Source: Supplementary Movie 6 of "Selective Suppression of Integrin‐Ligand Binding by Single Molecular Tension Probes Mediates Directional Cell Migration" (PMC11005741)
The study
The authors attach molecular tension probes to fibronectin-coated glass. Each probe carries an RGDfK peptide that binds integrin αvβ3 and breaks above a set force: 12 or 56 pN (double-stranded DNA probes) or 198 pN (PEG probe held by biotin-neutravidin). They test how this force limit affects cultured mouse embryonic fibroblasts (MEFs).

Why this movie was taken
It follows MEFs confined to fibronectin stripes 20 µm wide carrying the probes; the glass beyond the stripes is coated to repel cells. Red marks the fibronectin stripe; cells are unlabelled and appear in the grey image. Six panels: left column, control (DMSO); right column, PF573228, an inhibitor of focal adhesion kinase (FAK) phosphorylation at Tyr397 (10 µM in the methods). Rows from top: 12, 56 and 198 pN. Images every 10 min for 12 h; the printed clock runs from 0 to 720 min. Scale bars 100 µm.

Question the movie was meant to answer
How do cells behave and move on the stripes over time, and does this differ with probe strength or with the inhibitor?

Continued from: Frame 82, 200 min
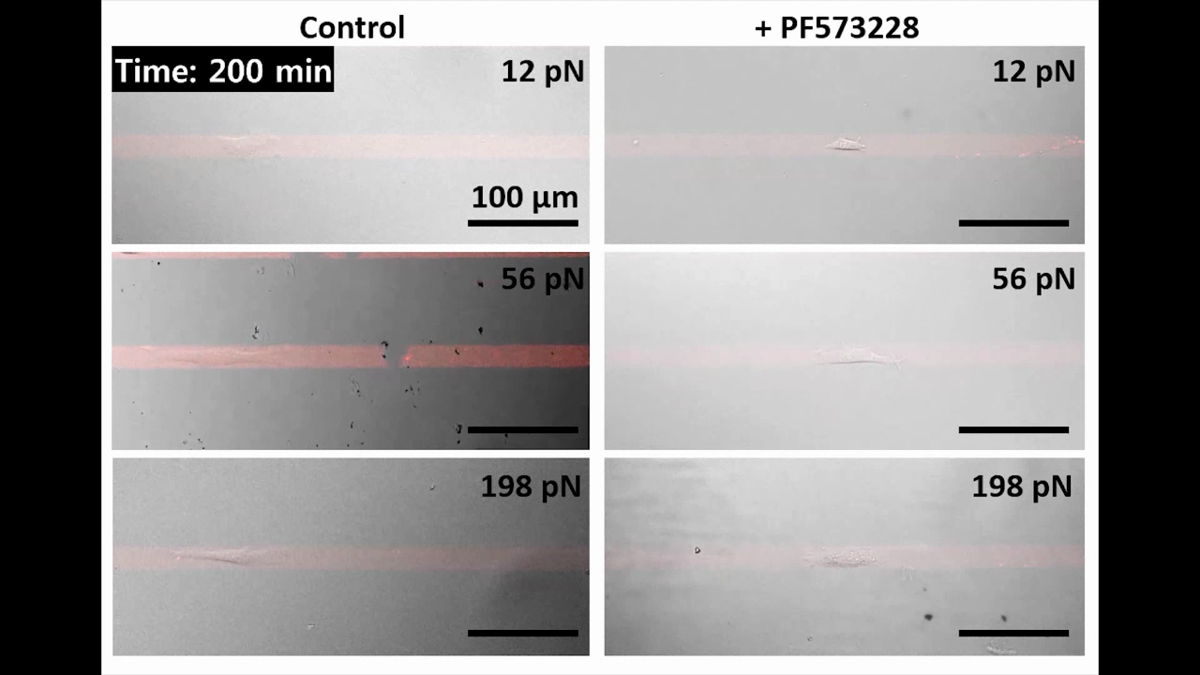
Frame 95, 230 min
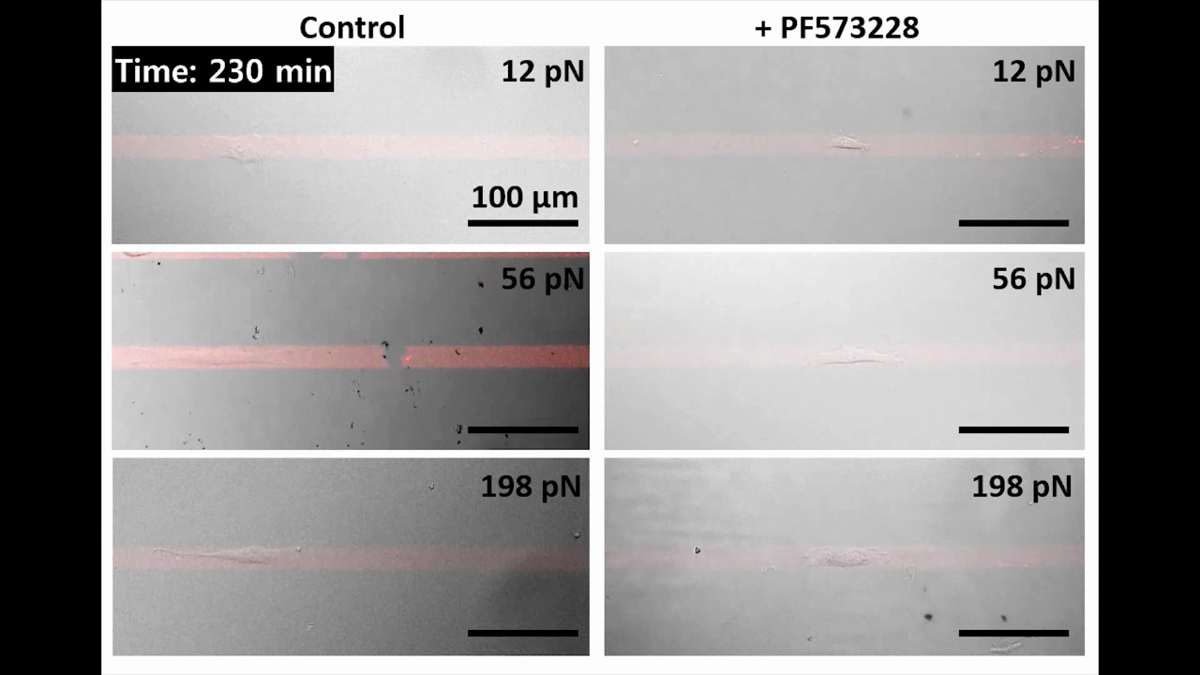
The 198 pN control fibroblast now looks polarised, with its thick body shifted about 15-20 µm along the track toward its broad end and a thin, curled-tip process left stretched out behind. The broad end is probably the front, while rear adhesions hold the process as a tail. That tail is distinct again by 220 min, so my reading of it as an exploratory process that had shortened now looks doubtful. Sustained displacement is still needed to call this migration.

The 56 pN control stays where it was: its long, flat body keeps its distance from the stripe break while fine tips work at both ends, so it is still bipolar. On 12 pN probes, the thick, nucleus-bearing part of the control has become a clear oval of about 40 µm lying against one stripe edge, with a very thin lamella still running along the opposite edge and ahead of it. The cell has probably flattened around its nucleus rather than contracted.

The inhibited cells stay in place: the 12 pN cell only reshapes its ends, the 56 pN cell holds its length, and the 198 pN cell spreads slightly, to about 75 µm.

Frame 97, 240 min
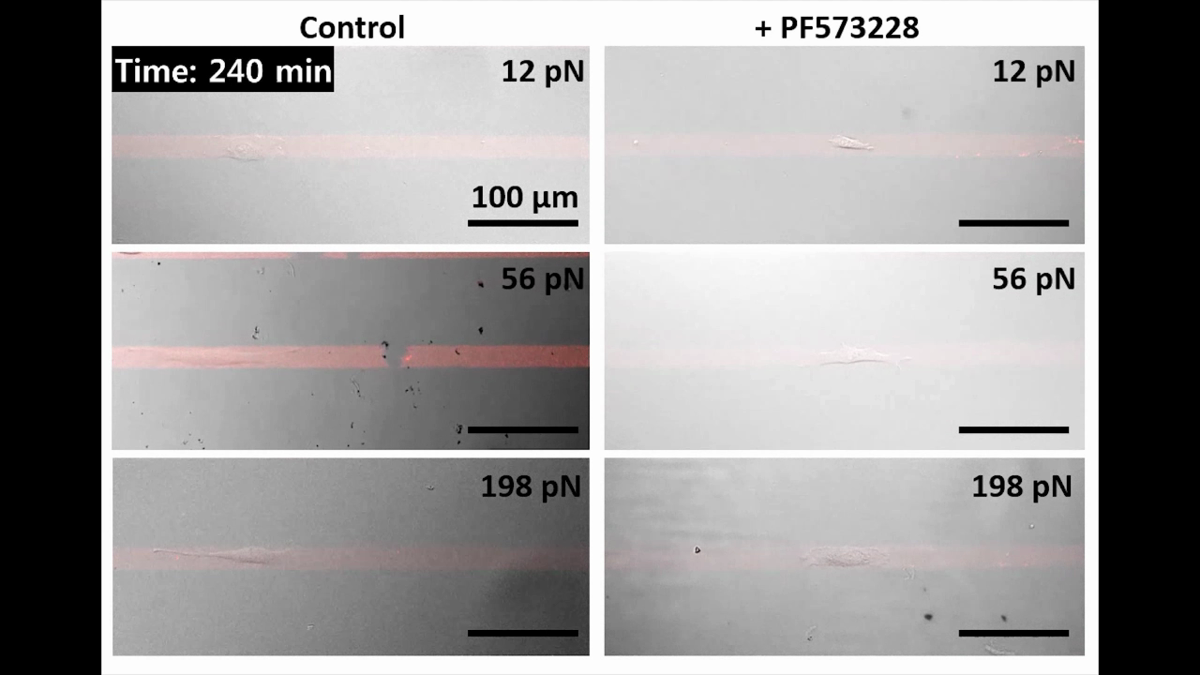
The 198 pN control fibroblast is holding its polarised shape under tension rather than advancing. Its tail, curled at the tip at 230 min, is now nearly straight with its end in the same place, but the thick body has moved no more than about 2 µm and the small knob at its front has pulled back by several micrometres. Actomyosin has probably taken up slack between an anchored rear and a front that has not gained ground, so forward traction and rear grip are balanced for the moment.

The 12 pN control raises a ruffle at the leading edge of its thin lamella, about 65 µm from its far end, while its nucleus-bearing body stays in place. Protrusion there is continuing ahead of the body despite the weak probes.

The 56 pN control now shows fine processes at both ends, along the stripe edge, giving it a span of roughly 150 µm with no preferred side. With FAK inhibited, the 56 pN cell pushes its split tip out by about 6 µm as its side edge smooths, and the 12 pN cell's tapered end lengthens slightly. Neither body moves appreciably, so protrusion still isn't becoming travel. The inhibited 198 pN cell shows little change.

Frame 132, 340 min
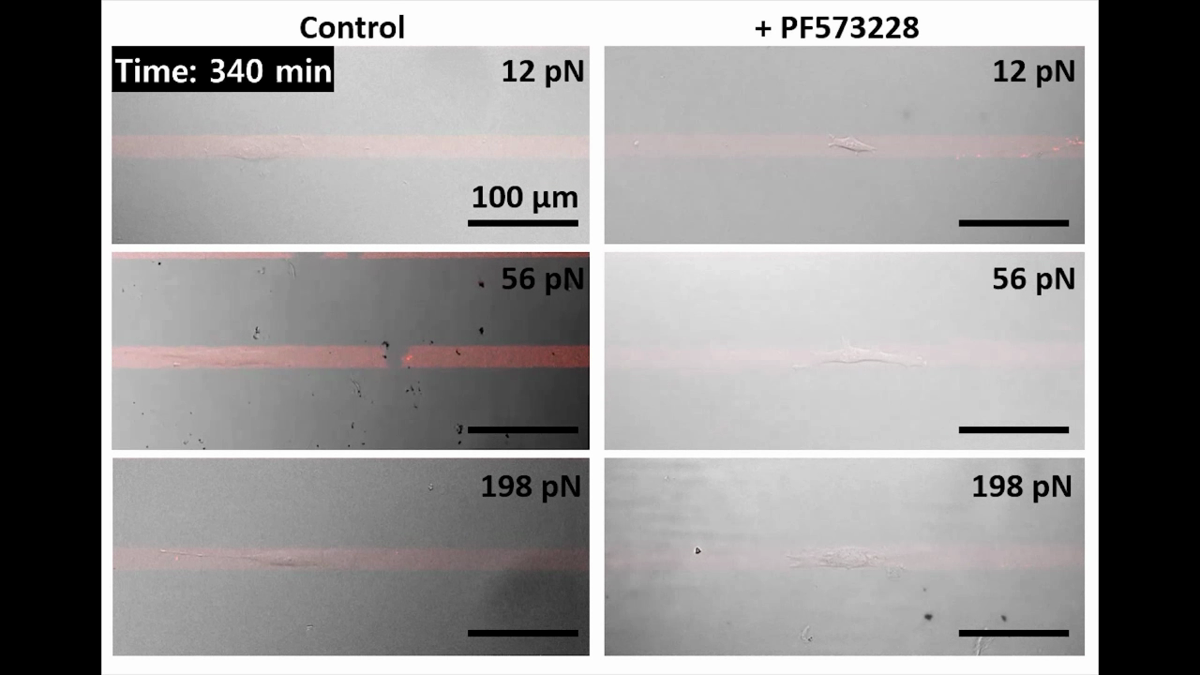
The 198 pN control fibroblast is advancing again: its thick body has moved roughly 30-35 µm toward the broad end, while the tail tip has shifted only slightly in the same direction, leaving the cell about 155 µm long. Repeated movement in one direction strengthens the case for polarised migration, but the rear still follows poorly; the tail has thinned until it looks beaded. Rear adhesions probably resist actomyosin pulling, perhaps because their bonds hold to 198 pN.

The 56 pN control also begins to choose a side. Late in the interval its thick body shifts about 15 µm toward the stripe break while the half behind it narrows into a strand with its tip held, so this cell too is probably forming a tail.

The inhibited 56 pN cell pulls its fine tips in and then re-extends both, to about 120 µm, around a nearly stationary body, and it raises a small spike at the stripe edge. Losing FAK Tyr397 signalling therefore still permits strong elongation. The inhibited 198 pN cell spreads more faintly at both ends, also in place. On 12 pN probes, the inhibited cell splays its blunt end into points yet stays near 40 µm.

The 12 pN control flattens and lengthens to perhaps 90 µm, so weak probes alone do not keep a cell short.

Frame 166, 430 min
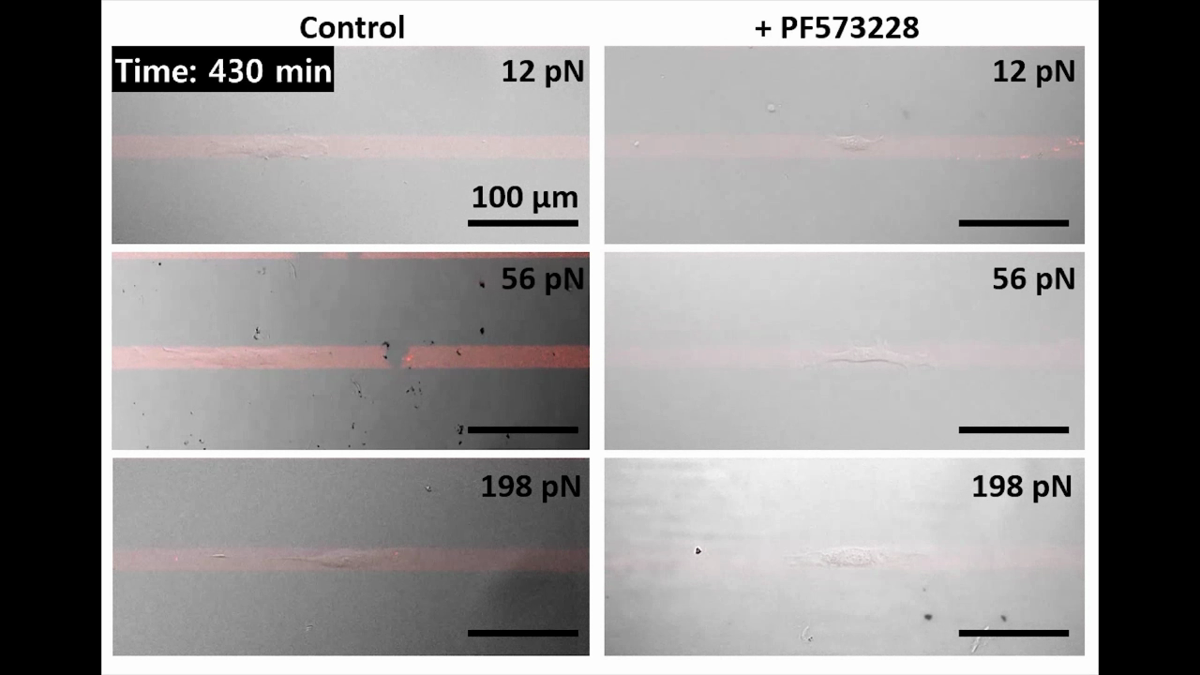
The 198 pN control fibroblast breaks its hold on the rear. Its body advances roughly 50 µm toward the broad end over 90 min, and the old tail first thins into a row of beads and then leaves a short bright segment, about 15-20 µm long, that slides forward by some 50 µm. The body carries its own shorter taper, and a faint gap of nearly 30 µm now lies between the two. The tail may have been pinched off while rear adhesions held, or a thread too thin to resolve may still join the pieces.

The other two controls lean the same way. On 12 pN probes, the cell reaches about 110 µm; its rear tip stays put while its front gains about 15 µm and its body follows by nearly 20 µm, so travel has begun despite weak probes. The 56 pN control's body edges perhaps 10 µm closer to the stripe break.

Inhibited cells keep remodelling without travelling. On 56 pN probes, the cell's edge spikes come and go and one tip splits again, while its body shifts under 10 µm. The 198 pN cell holds its granular body in place between faint, changing fringes. Protrusion without a lasting front probably reflects lost FAK signalling, though each condition has one cell. The inhibited 12 pN cell flattens, with tapers at both ends, to nearly 50 µm.

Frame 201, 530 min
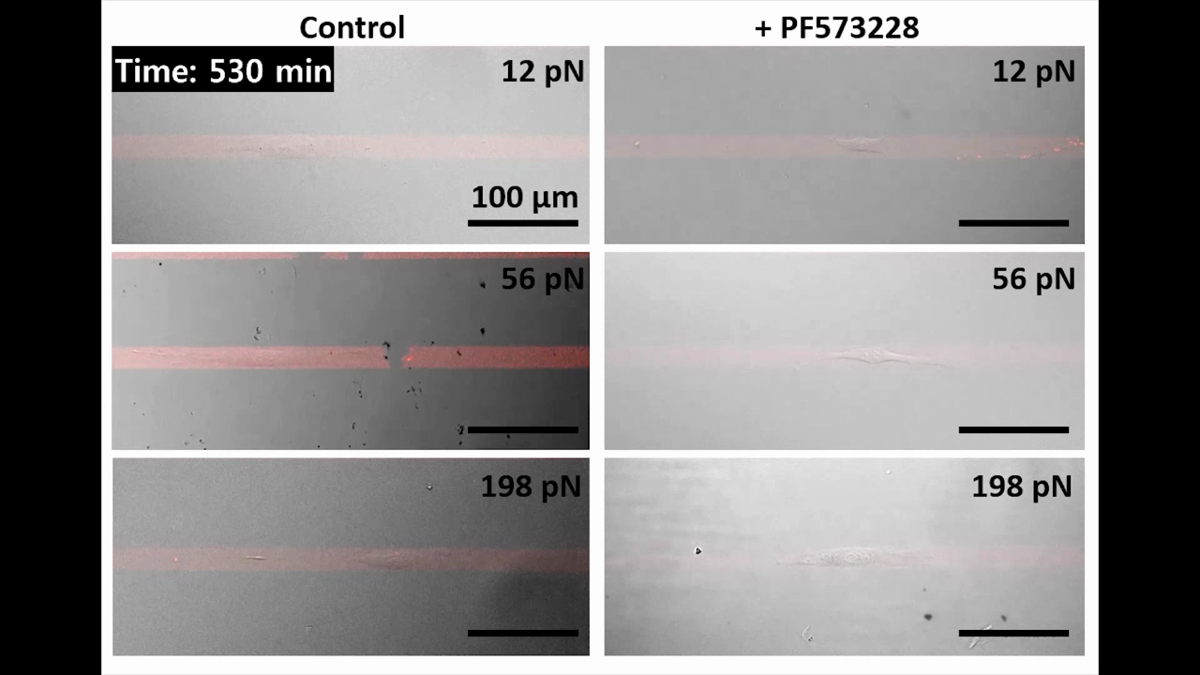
The 198 pN control fibroblast is travelling fast and is leaving its old tail behind. Its body moves roughly 45 µm toward the broad end in 100 min, whereas the bright segment behind it advances only about 30 µm, so the gap between them widens to nearly 60 µm. The segment keeps its length while the body has its own short rear taper, which fits a piece of cytoplasm pinched from the tail that now creeps along the track by itself; a connecting thread would have to be too fine to see.

The 56 pN control is moving as well. Its flat body has gone about 20 µm closer to the stripe break, fine processes at its front end within 20 µm of the gap, and its rear trails as a broken strand. The 12 pN control's body also gains about 15-20 µm in the direction of its front.

The inhibited 56 pN cell loses its upper edge spikes and thins at one end, but the tip of that end stays fixed as a small spot joined by a faint strand. Its body drifts only about 10 µm the other way, a weak bias at most. The inhibited 198 pN cell reaches about 145 µm around a fixed body, and the inhibited 12 pN cell only reshapes its edges.

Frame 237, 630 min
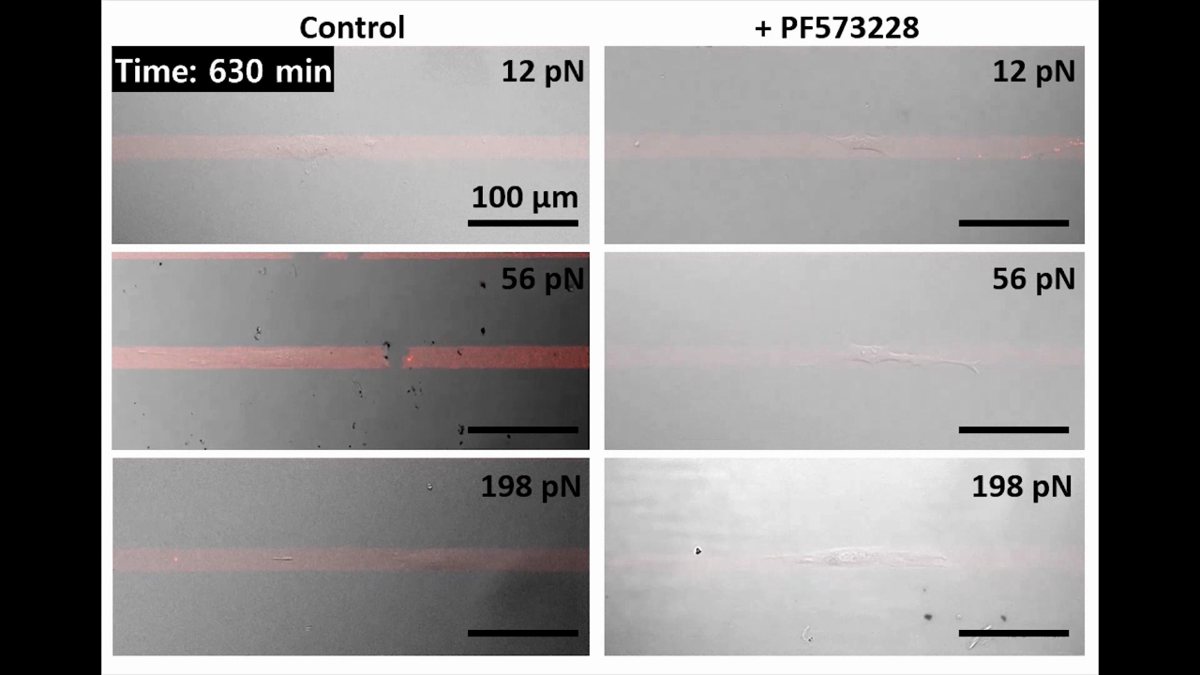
The 198 pN control fibroblast keeps its front and its direction: the thick body moves another 40 µm or so along the track, faster than the bright segment left behind, which advances about 25 µm and then slows. The gap between them still shows no thread, so the segment is probably a detached scrap of tail, and the cell itself is now free of its old rear adhesions.

The 56 pN control gains roughly 15 µm and its thin front reaches the edge of the stripe break, where fine ridges appear. Fibronectin ends there, so the cell's next step depends on what its front can find beyond the edge. The 12 pN control's body moves about 20 µm, with a ruffle well ahead of it, so travel on weak probes is now established, though slow.

The inhibited 56 pN cell extends its longer taper by about 20 µm by 550 min, then creeps and splays it at the stripe edge. The opposite side thins, but its far tip stays in place and is linked to the cell by a fine strand. The nucleus-bearing part stays within about 10 µm. Two ends that both hold probably keep the body between them; what is missing may be adhesion turnover at either side. The inhibited 198 and 12 pN cells also stay in place, changing only their fringes and edges.

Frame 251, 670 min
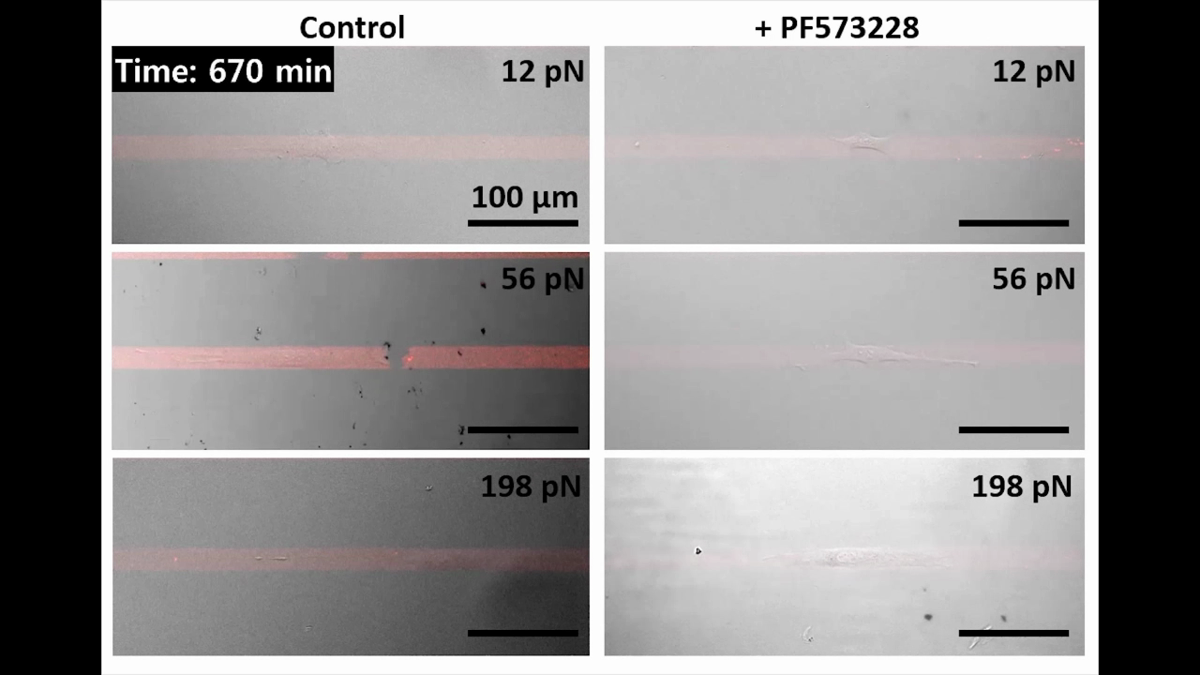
The bright segment left by the 198 pN control has stopped following its parent cell and reversed. It slides back by several micrometres and briefly splits into two beads, while the cell body, now flat and faint, continues a few micrometres forward. A tail tugged by the cell could only move toward it, so this reversal supports a separate fragment with its own weak motility or recoil, not a rear held by adhesions.

The 56 pN control is testing the stripe break. A small bright tip pushes past the coated edge by 660 min, at the end of a fine ridge, and is withdrawn again by 670 min. Filopodium-like protrusion can cross the edge, but integrins have little to hold on repellent glass, so the tip does not last.

The 12 pN control loses its far ruffle and bulges over both stripe edges, yet its body still moves about 9 µm in 40 min, the pace it had before.

The inhibited 56 pN cell straightens its long taper without reaching further, and the fine process at its opposite end remains at the spot where it has been held, so both ends are still anchored around a still body. The inhibited 12 pN cell barely changes, and the 198 pN cell's granular body holds its place as its fringe fades.

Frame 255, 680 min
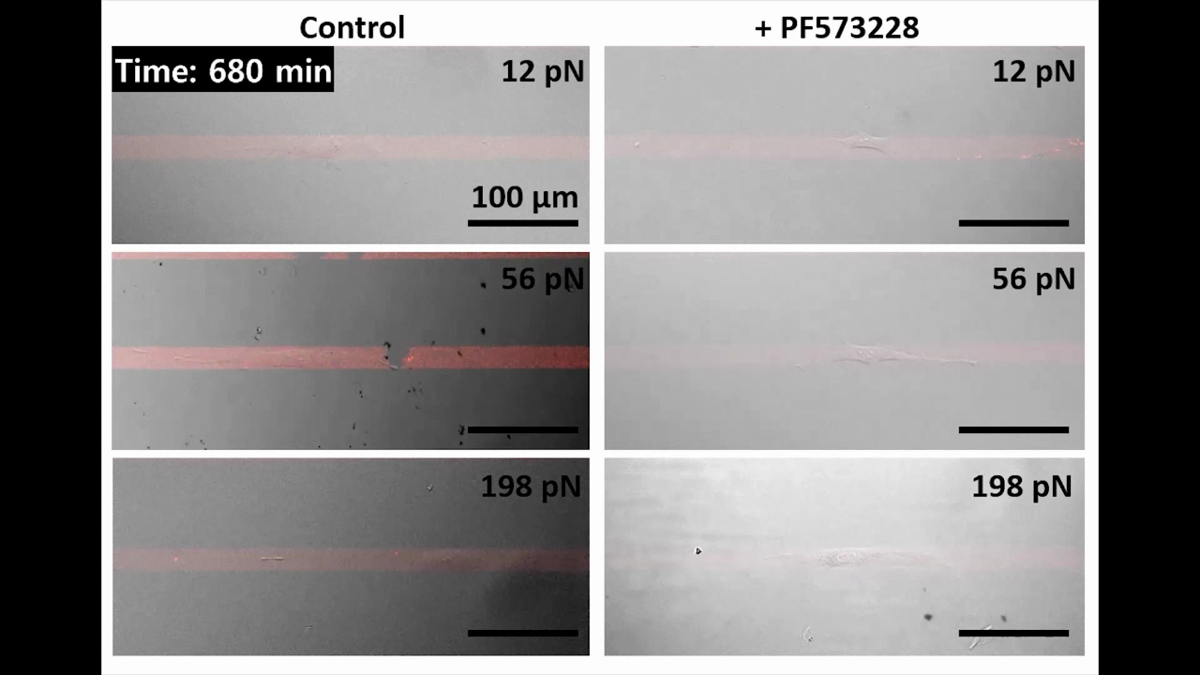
The 56 pN control fibroblast is again reaching into the break in its stripe. A slender process about 15 µm long runs obliquely to the near edge and ends in a thick tip some 7 µm out over uncoated glass, at the corner where an earlier tip had appeared and withdrawn. Its repeated growth from the same place, in line with the cell's front, makes it a probing protrusion rather than debris. The cell body lies about 70 µm behind and has halted only briefly, if at all.

The 12 pN control withdraws the bulge it had pushed over one side of its stripe, and the one on the other side shrinks. Membrane beyond the coated strip has almost nothing for integrins to hold, so actomyosin and membrane tension probably pulled it back, whatever the probe's force limit. The body inches on by about 2 µm.

The inhibited cells hold position: the 56 pN cell keeps its long taper and the fine process at its other end. The 198 pN control's body keeps its forward place, and the two beads of the detached segment lie closer together without clear net travel.

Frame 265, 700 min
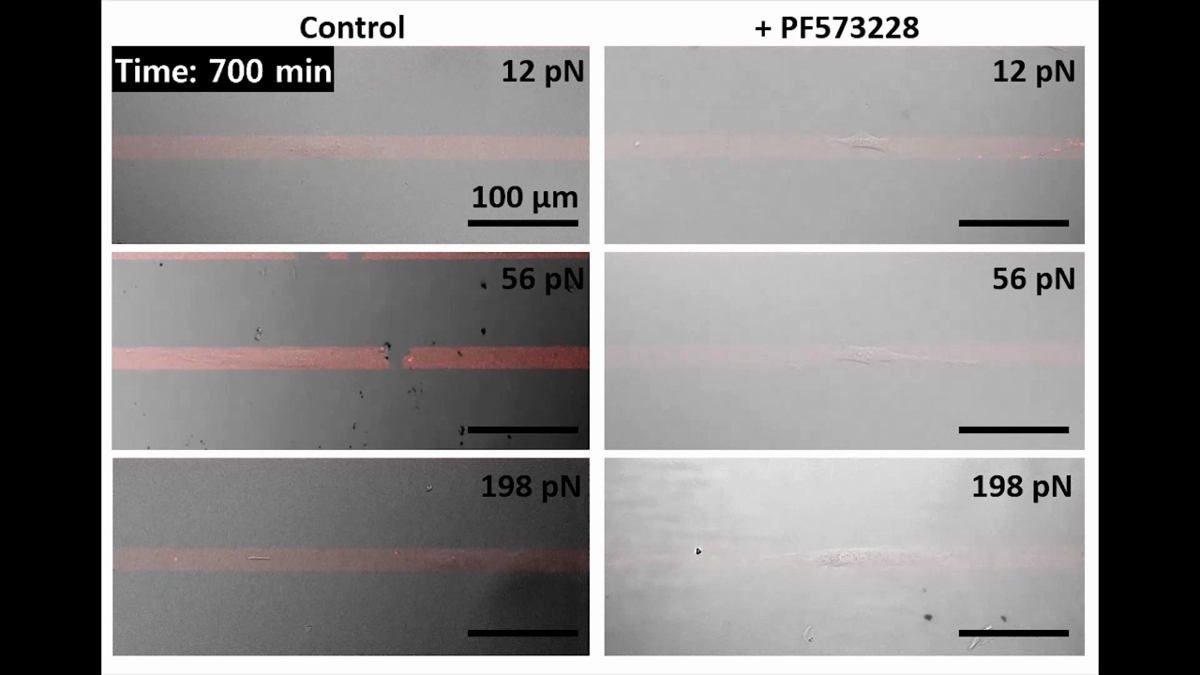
The 56 pN control fibroblast keeps exploring the break with short-lived protrusions. The process that reached over uncoated glass is gone within 10 min, and by 700 min a rounded knob sits at the opposite corner of the same edge. The cell's front is probably switching between contact points, with each tip collapsing when it finds no ligand, though the knob alone could be a loose particle. Its body stays close behind, so the border delays the cell rather than turning it round.

The 198 pN control's body holds its advanced position or creeps on. The bright segment far behind it slides about 10 µm further back, away from the cell, and its beads rejoin into one rod. The piece is therefore not being reeled in by the cell's contraction.

The inhibited cells make no such shift. The 56 pN cell's long taper becomes thinner and fainter, but its tip keeps its place and the body stays put. The 12 pN cell keeps its pointed ends, and the 198 pN cell's granular body holds position. The 12 pN control remains flat on its stripe and continues its slow advance, by about 2 µm.

